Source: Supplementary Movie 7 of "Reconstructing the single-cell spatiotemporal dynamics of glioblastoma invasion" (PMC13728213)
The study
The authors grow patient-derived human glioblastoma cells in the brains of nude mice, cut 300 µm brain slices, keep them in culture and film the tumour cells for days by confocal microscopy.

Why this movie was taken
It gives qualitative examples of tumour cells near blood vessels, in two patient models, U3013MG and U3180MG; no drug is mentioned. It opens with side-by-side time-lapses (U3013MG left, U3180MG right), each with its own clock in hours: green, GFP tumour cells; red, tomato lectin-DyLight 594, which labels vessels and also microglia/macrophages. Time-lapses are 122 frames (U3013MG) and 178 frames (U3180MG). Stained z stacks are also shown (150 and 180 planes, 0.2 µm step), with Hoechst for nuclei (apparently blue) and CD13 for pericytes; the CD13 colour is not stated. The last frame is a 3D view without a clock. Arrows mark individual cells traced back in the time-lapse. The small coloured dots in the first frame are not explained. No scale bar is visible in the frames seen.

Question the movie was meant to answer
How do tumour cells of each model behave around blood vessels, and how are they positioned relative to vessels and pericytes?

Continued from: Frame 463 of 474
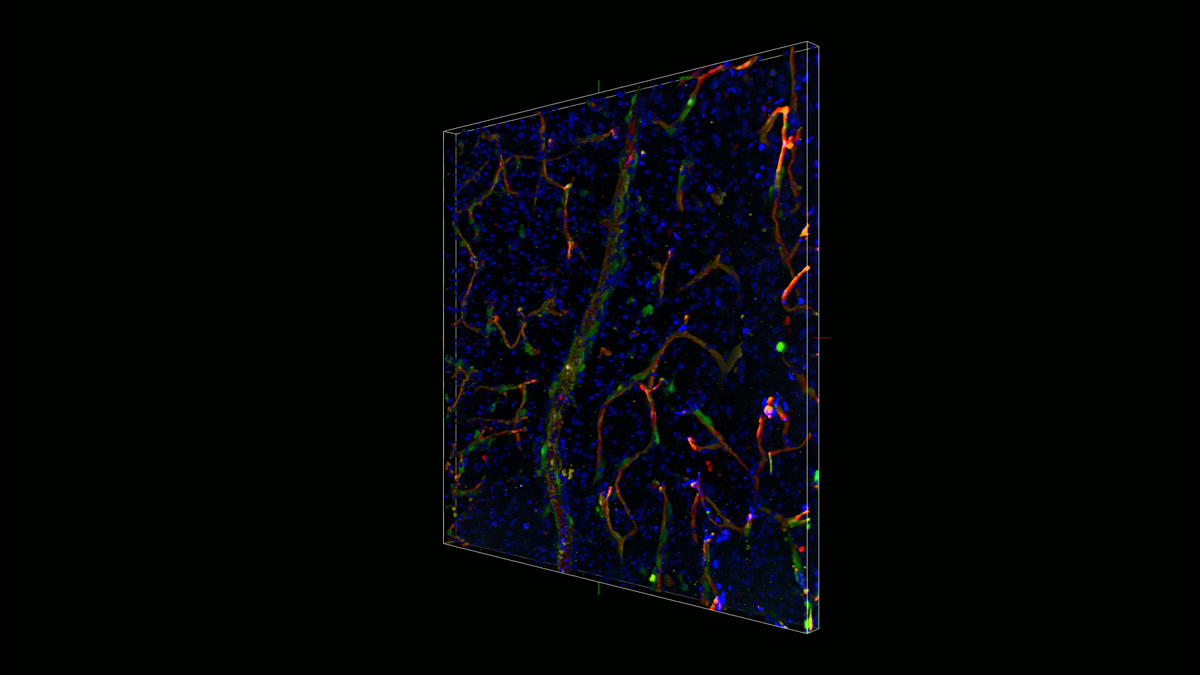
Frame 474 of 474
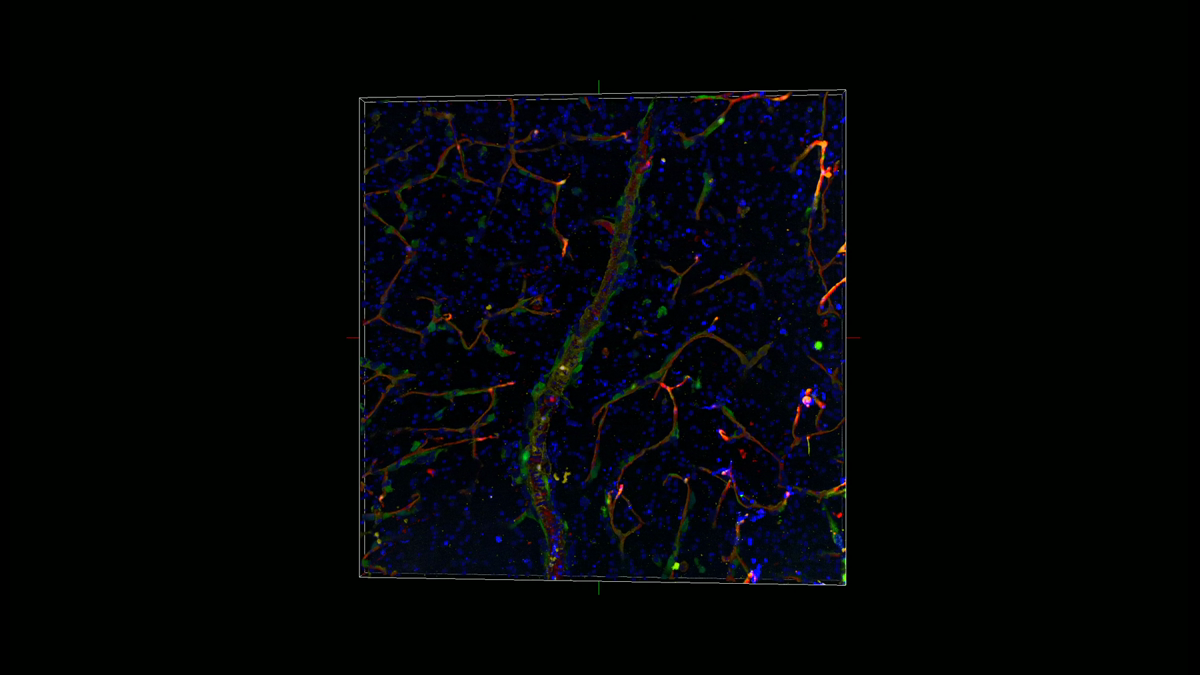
The U3180MG tumour cells keep their vascular neighbours as the fixed volume turns back to face-on, so no cell moves here, and the film ends on a mainly perivascular arrangement. GFP still borders both flanks of the large vessel, whose cross-banding, probably smooth muscle, shows again in its lower stretch. Its upper, strongly lectin-positive side branch swings back into view with little GFP, while its lower side branch keeps its GFP lining, so tumour cells have not spread evenly from this vessel into its branches. On the capillaries, cells remain separate, elongated swellings, some near forks. The compact cell between the large vessel and the arched capillary stays clear of both through the turn, as does the bright, round cell.

Taken together, U3180MG cells mostly hold or slide along vessels, whereas U3013MG cells mix parenchymal exploration with selective vessel use. With one region shown per model, this contrast is illustrative. Tumour cells lie close to CD13-positive walls in both, but whether they grip pericytes or the basement membrane remains unresolved.

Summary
Human glioblastoma cells invade living brain slices by elongating and moving through parenchyma or along vessels, where the outer wall probably supplies adhesive matrix. U3013MG was filmed from 0.8 to 103.7 h. Many spindles appeared in one step at about 32 h, probably because the imaged plane shifted, and more arrived gradually. One cell advanced through parenchyma, another rounded for about 2 h and re-elongated, and a strand of several cells came apart after about 83 h: its leading cell turned back round a bend while a trailing spindle slid away. By 99–104 h one cell had reached a vessel junction and turned along a branch. U3180MG cells, filmed from 0.7 h, thickened into a sleeve along a large vessel, held or slid along capillaries, and lined a side branch by 118.6 h. Migration, division and focus could all have added GFP.

The later stained stacks and rotations show fixed tissue, so they give position, not movement. GFP cells lay beside CD13-lined vessels in both models: selectively in U3013MG, more consistently in U3180MG.

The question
The movie answers it partly. U3180MG cells are mainly perivascular here: they persist on vessels in the time-lapse (frames 61–127), flatten outside the CD13-lined wall of the large vessel (around frames 318–328), and keep their vascular neighbours through rotation (frames 375–474). U3013MG cells are mixed: they explore parenchyma (frames 61–112), but some follow vessels (frame 127), and chains run beside lectin- and CD13-positive microvessels (frames 128–302). Tumour cells in both models therefore lie close to pericyte-covered walls, probably on the outer side, most clearly in U3180MG. Whether they touch pericytes, endothelium or basement membrane is unresolved. Other glioblastoma cells in brain slices extend processes onto pericytes (PMC4102477), so contact is plausible. The contrast between models is illustrative, not a fixed property: in another recording from this study, U3013MG cells stream along vessels, and its authors describe U3180MG as diffusely invading.

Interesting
1. U3180MG cells occupy one connected network unevenly: the large vessel carries a patchy sheath and its lower side branch is lined with GFP, while its upper side branch and the four-armed capillary carry little (frames 334–474). Local matrix, vessel type or arrival history could explain this. I am fairly confident of the pattern, not the cause. Test it by staining laminin and smooth-muscle actin, mapping occupancy across slices, and tracking cells at forks.

2. Ruffled, rounded CD13-positive cells away from vessels are common in the U3013MG slice (frames 128–302) but much rarer in U3180MG. They may be macrophages, which express CD13 (PMC3766993), responding to injury or tumour. Their separation from vessels is clear; their identity and model-dependence are uncertain. Co-stain IBA1, CD68 and PDGFRβ in replicate slices, including tumour-free ones.

3. A U3013MG cell contracted to about a third of its length, stayed round for about 2 h, and re-elongated as one spindle with similar total GFP (frames 93–100), before bending and extending again (frames 101–109). This suggests repeated repolarisation, perhaps route-searching, more than division. Confidence is moderate, because cells overlap and a daughter could leave the plane. Test with sparse labelling, 3D tracking, a nuclear marker and a polarity reporter, comparing reversals on and off vessels.

